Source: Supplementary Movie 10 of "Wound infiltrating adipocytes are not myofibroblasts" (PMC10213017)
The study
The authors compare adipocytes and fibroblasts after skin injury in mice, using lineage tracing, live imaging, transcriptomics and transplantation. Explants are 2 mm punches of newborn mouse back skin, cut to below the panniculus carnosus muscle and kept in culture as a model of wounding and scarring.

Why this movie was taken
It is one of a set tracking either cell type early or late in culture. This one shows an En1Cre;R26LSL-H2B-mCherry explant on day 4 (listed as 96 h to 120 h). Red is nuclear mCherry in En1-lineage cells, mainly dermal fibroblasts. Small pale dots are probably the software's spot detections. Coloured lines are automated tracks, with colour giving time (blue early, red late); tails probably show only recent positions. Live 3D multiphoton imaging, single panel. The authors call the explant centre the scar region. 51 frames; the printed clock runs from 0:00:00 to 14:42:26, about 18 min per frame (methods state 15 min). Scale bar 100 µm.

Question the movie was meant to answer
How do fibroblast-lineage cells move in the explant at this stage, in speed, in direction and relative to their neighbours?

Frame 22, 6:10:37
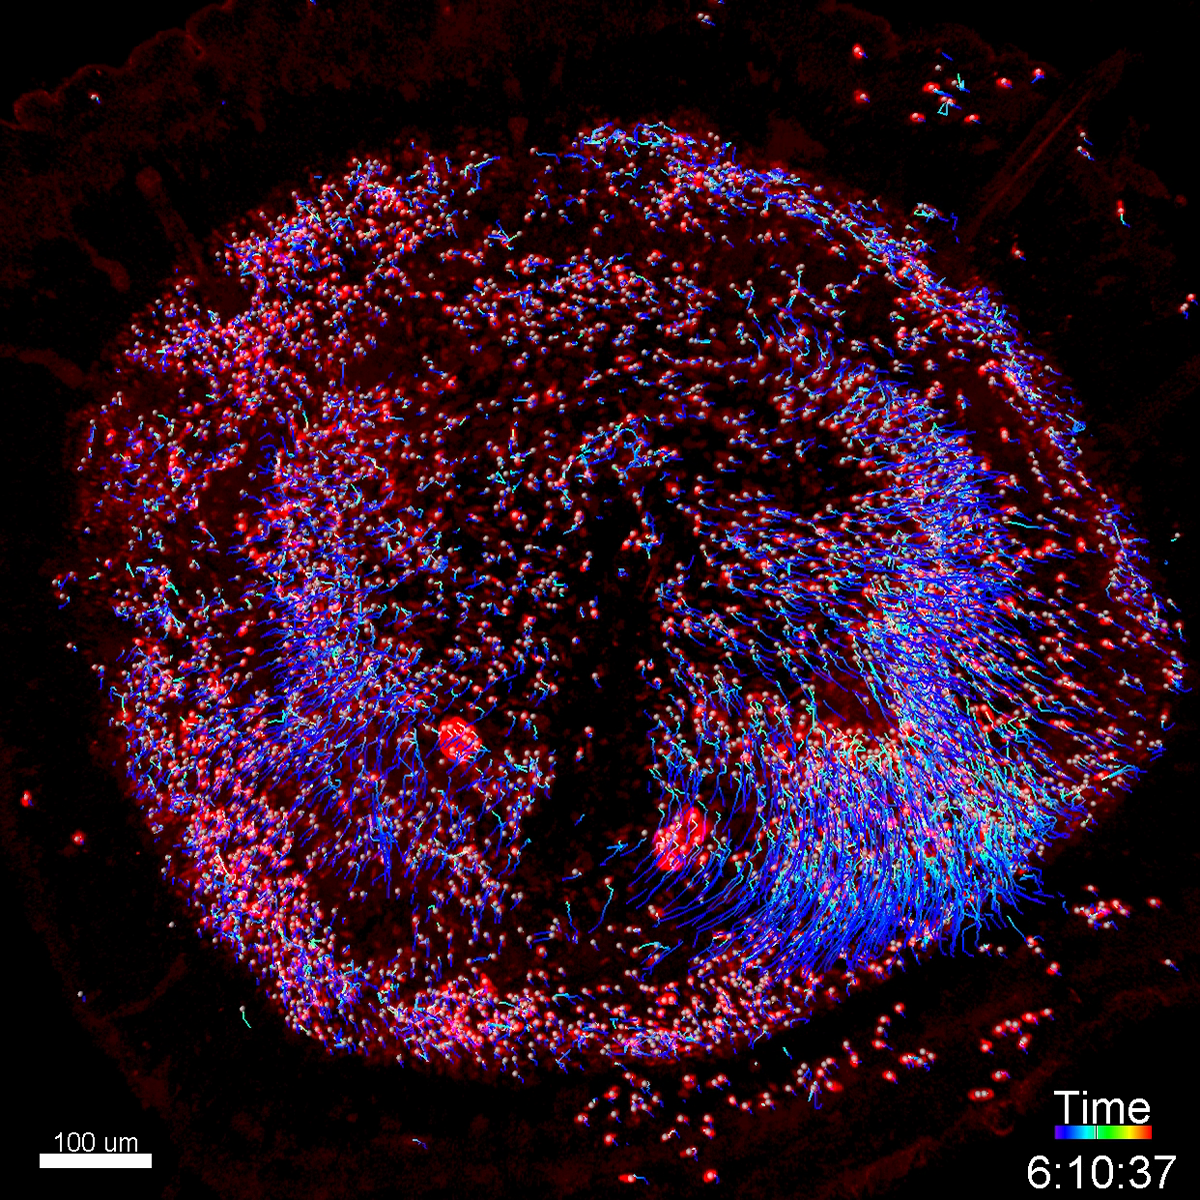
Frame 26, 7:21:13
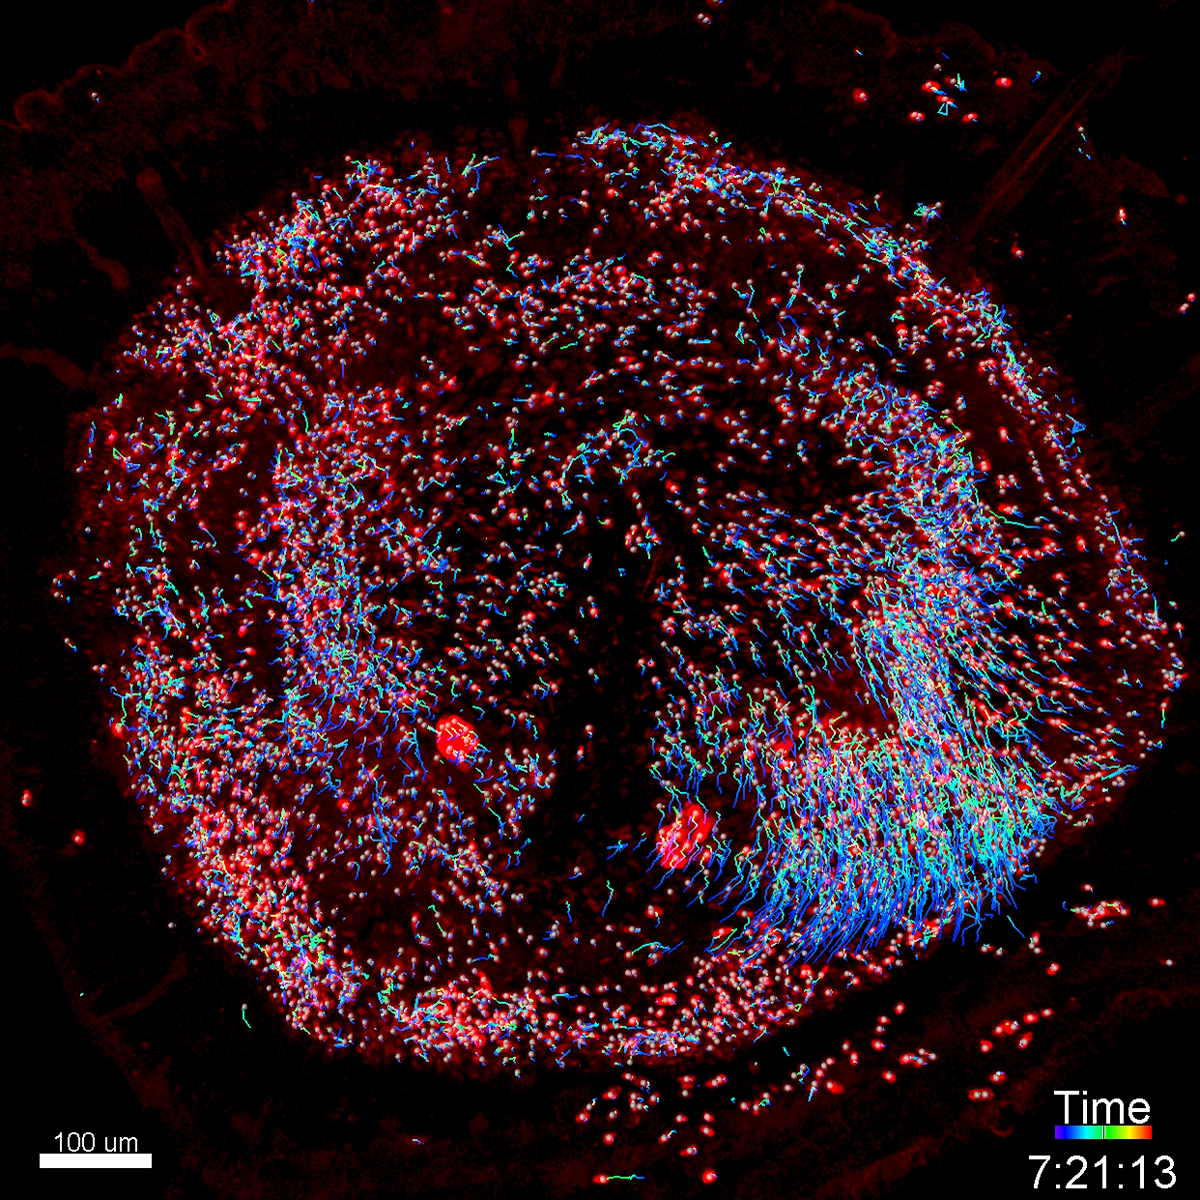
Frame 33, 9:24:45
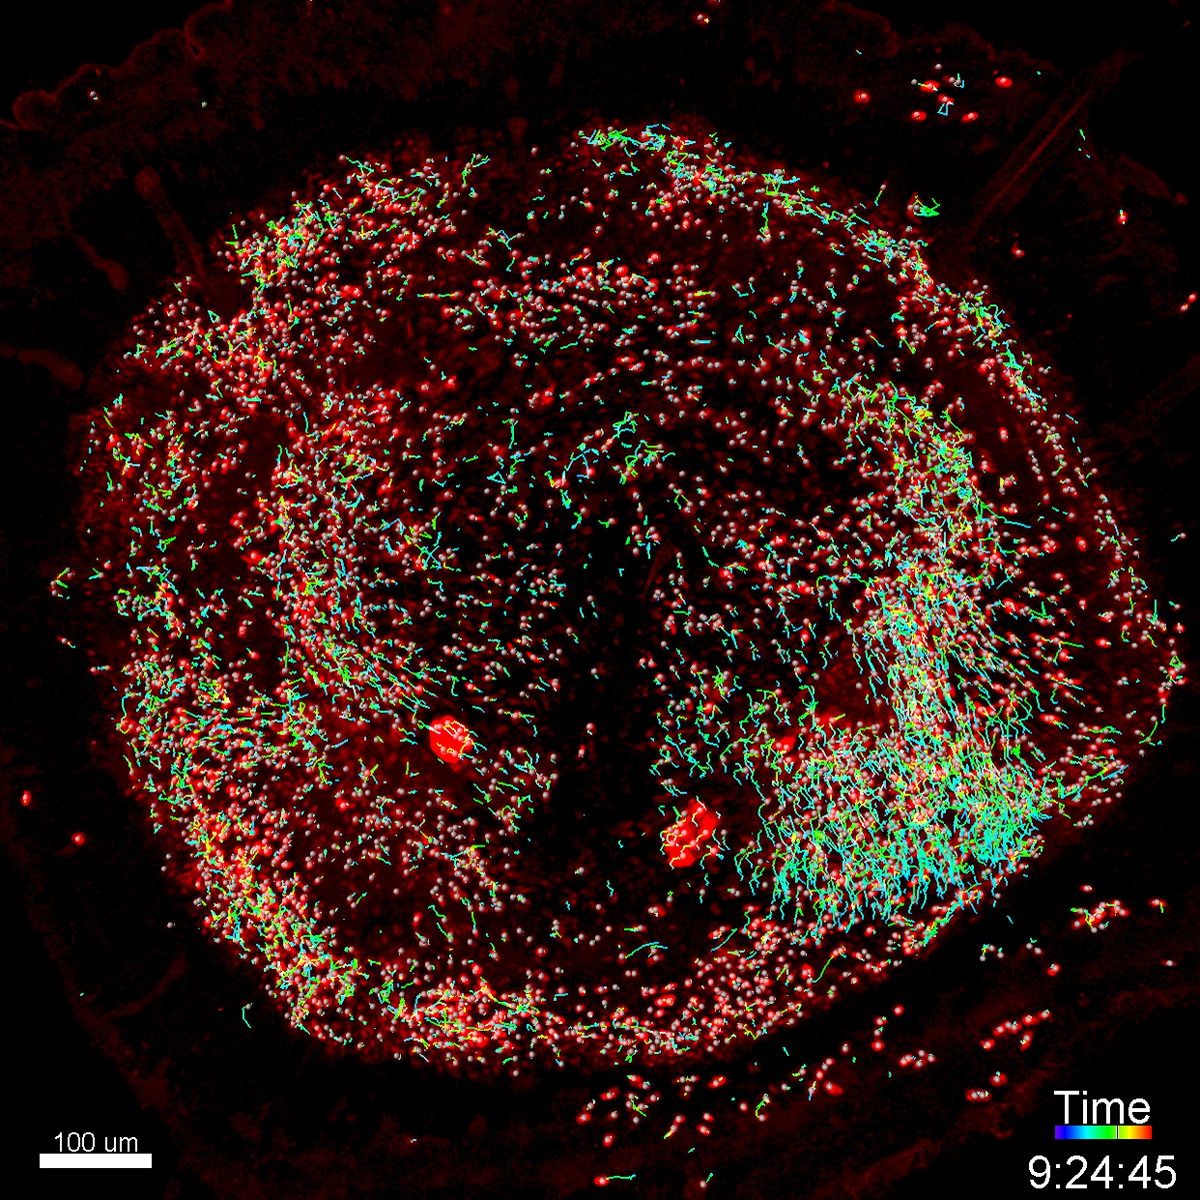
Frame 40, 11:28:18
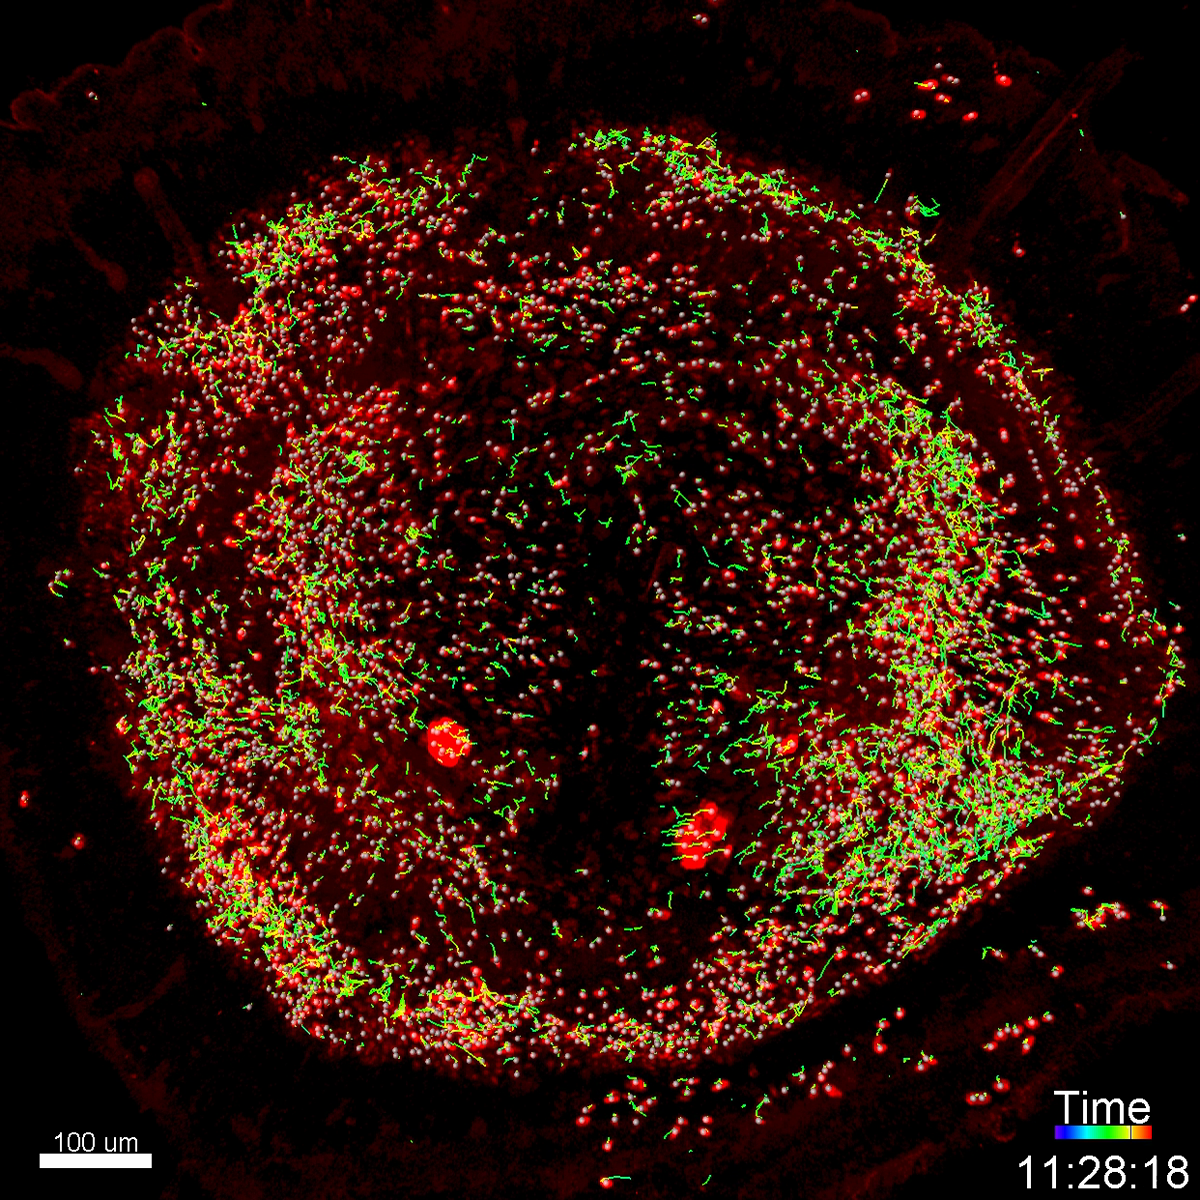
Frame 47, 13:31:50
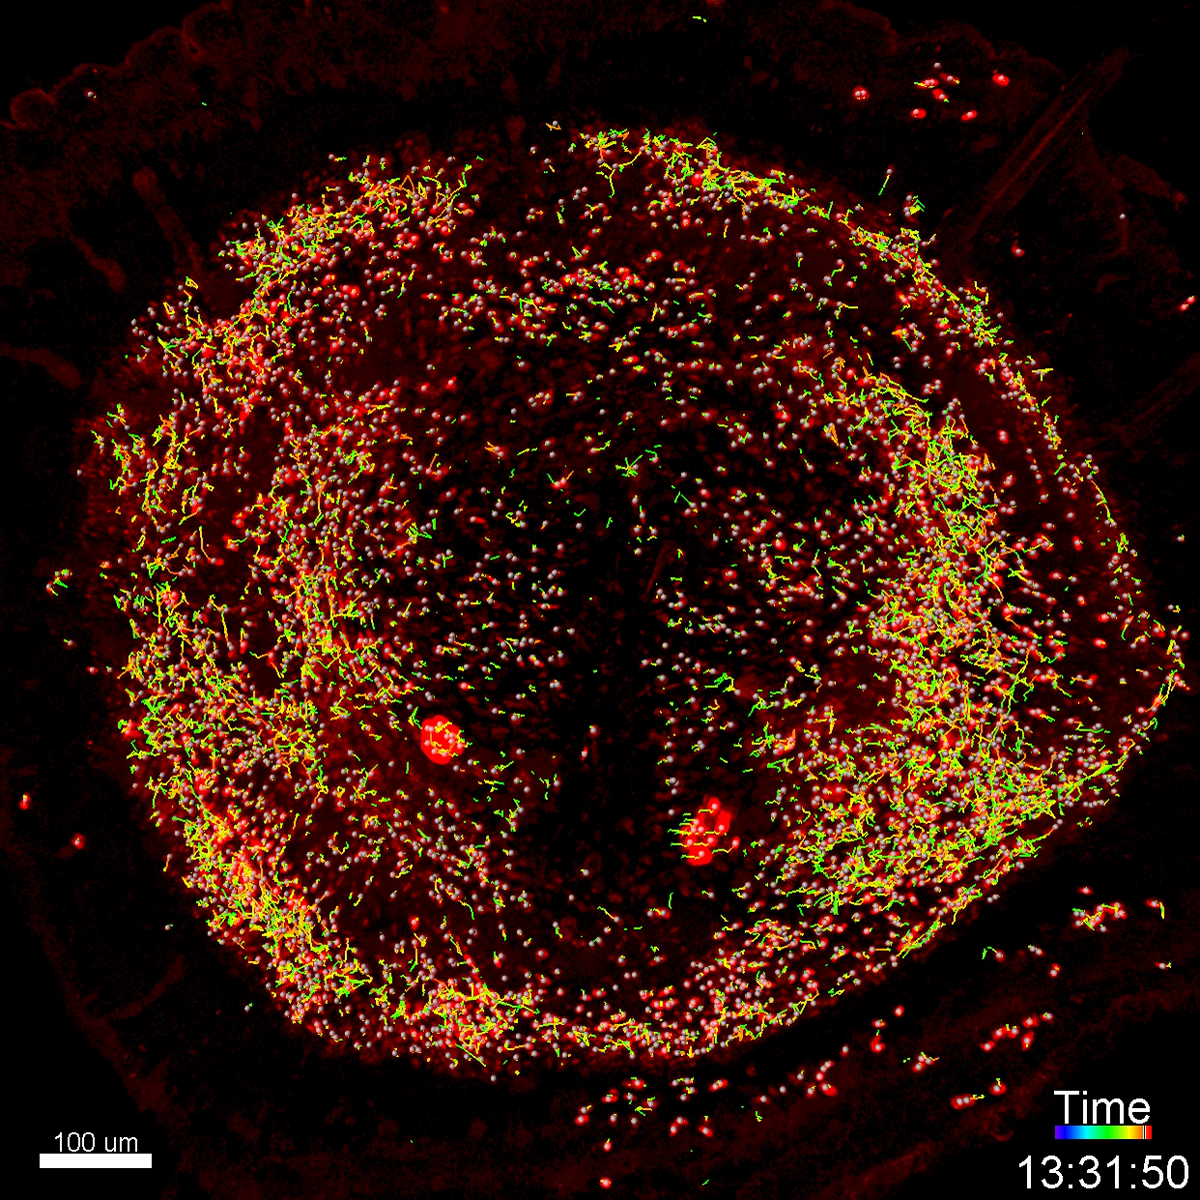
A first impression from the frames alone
Tissue beside the cleft drifts apart sideways after inward convergence has ended. Seen: the masses stay about 180-200 µm apart across the cleft up to about 6 h. They then separate by roughly 40 µm by 14.7 h, while flank-to-flank distance barely changes. One mass had earlier moved toward the cleft and reversed. The other travelled up along the cleft, then turned nearly 90 degrees toward its own flank at about 9.5-10.5 h, as its internal tails change from lengthwise to parallel and sideways. Neighbouring cells follow more weakly, and cells outside stay put. Known: dense fibroblast tissue can contract through actomyosin and shared matrix. Inference: the explant changes from one inward contraction to two local pulls, one per flank, which would open rather than close the centre of a scar model. Recoil, unfolding or tilting in depth are alternatives.

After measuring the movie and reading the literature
Scar-model tissue parts briefly along a central gap
In one cultured mouse-skin explant, the early inward rush of fibroblasts fades after about four hours and then, from about 6 to 12 hours, most tracked cells beside a central gap creep away from it, and two bright cell clumps end up about 34 micrometres further apart in the flattened image.

Three tests that the mechanism needs cannot be run from this file: movement in depth, force or matrix, and a second day-4 fibroblast explant. What follows is movement in a flattened image of one explant.

The movie is meant to show fibroblasts streaming to the centre on day 4. They do, mainly for about four hours: outer cells start at 4.7 µm/h, 93% inward, and net radial movement is near zero in frames 15-43.

Then the tissue beside a cell-poor cleft parts. Two compact nuclear clumps go from 219 to 252 µm apart between frames 23 and 51, 16 µm left and 23 µm right. They were already separating slowly earlier; the left one reversed at 4.1-4.7 h and the right one's sideways phase began at about 7 h, before the drawn tails show it. Without the clumps' own nuclei, 130 of 184 left-bank and 120 of 145 right-bank tracks move away from the cleft in frames 22-44, at 1.5 µm/h relative to each other (95% 1.1-2.1). Of 1,292 test lines, the strongest opening lies beside the cleft. Background and outside nuclei barely move.

Several results cut the claim down. The banks stop parting by frames 44-51, when 38 of 85 right-bank tracks move away. 'One pull per flank' predicts that tissue moves into each dense band from its outer side as well: true on the right (127 of 165), unclear on the left (29 of 47). The clumps outrun their neighbours 2.7-fold, so they may lie at another depth. A side view of a day-5 explant in Supplementary Fig. 2a is a strong dome, so bending or tilting could look like this. I put residual in-plane convergence at about 0.35, movement in depth at 0.40 and relaxation at 0.20: the cause is open.

No other of three movies repeats it, and openings as fast occur off-centre in Movies 8 and 9. Day-4 adipocytes, described as random, show the same early inward burst (95-100% inward), so that phase is not specific to fibroblasts.

The source paper describes only uniform movement towards the scar region; Figs 2 and 4 and Supplementary Figs 2 and 3 show no such motion. The nearest paper, PMC7648088, already reports several swarms by day 3, reversals, relaxation and bending, then one mega-swarm by day 4. What remains new is small: one day-4 explant in which cleft banks moved apart for about six hours after convergence ended.

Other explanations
(1) Doming, bending, unfolding or tilt in depth, about 0.40. For: Supplementary Fig. 2a shows a day-5 explant from the side as a strongly raised dome; bending and vertical migration are published for this explant; both masses brighten in the first hour (A 163->232) and A again in frames 22-27 (215->242). Against, weakly: brightness is flat after frame 27 (A 241-244, B 198-205; A largely saturated, so insensitive); interior spots do not show clear rolling, but n is 6-15 and they differ from the outline by up to 1 µm/h. (2) Passive relaxation after the early convergence, about 0.20. For: begins as inward movement ends, is transient, and periodic shrivelling and relaxation is published. Against: bank opening peaks in frames 30-43 rather than decaying from 15, and the outer right side still moves inward. (3) Tile shift, drift or tracking artefact, about 0.05: background and outside nuclei barely move and the profile is smooth. (4) Masses as separate structures (cut follicle bulbs, nerve or vessel bundles) pulled by their own attachments: can accompany any of these; identity unknown.

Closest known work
NEAREST: PMC7648088 (opened), same group and explant: by day 3 several distinct swarms per explant, at least four in one movie, changing direction every 1-2 h; periodic shrivelling and relaxation; bending and vertical migration; then 'all fascia EPFs coalesced into a single mega-swarm by day 4'. Same: several foci, reversals, relaxation. Left as new: in one day-4 explant the banks of a cleft move apart for about 6 h after convergence ends; no separating movement was found in the passages read, but its figures and movies were not seen. PMC10008632 (opened): contractile smooth-muscle sheets open holes and retract into clusters at about 150 µm/h peak; same idea, about 100 times faster, on a dish. PMC4799373 (opened): cut fibroblast microtissue first opens, then closes by whole-tissue contraction. PMC5285442 (opened): model of wound contraction then retraction. PMC6498124 (title and opening only): tension stored in matrix.

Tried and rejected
Tile shift and drift: rejected. Duplicate frames: none. Rolling masses: no clear roll, few spots, weak. Two-sided convergence into both bands: held on the right (127 of 165), not clearly on the left (29 of 47). Persistence to the end: failed for the banks (0.08 µm/h, frames 44-51), though the masses still part at 2.05. Cleft width by largest empty interval between spots, frames 22 to 50: 64->94, 42->79, 61->67, 49->117 µm, and 118->102 at one height; spot count falls from about 3,480 to 2,500, so not relied on. Area divergence: cleft is the field maximum only in frames 29-36 (1.8%/h) and rim values exceed it in other windows. Flank-to-flank outline narrows by at most about 14 px from frame 23 to 51. 'Constant until 6 h': rejected. No depth is recoverable.

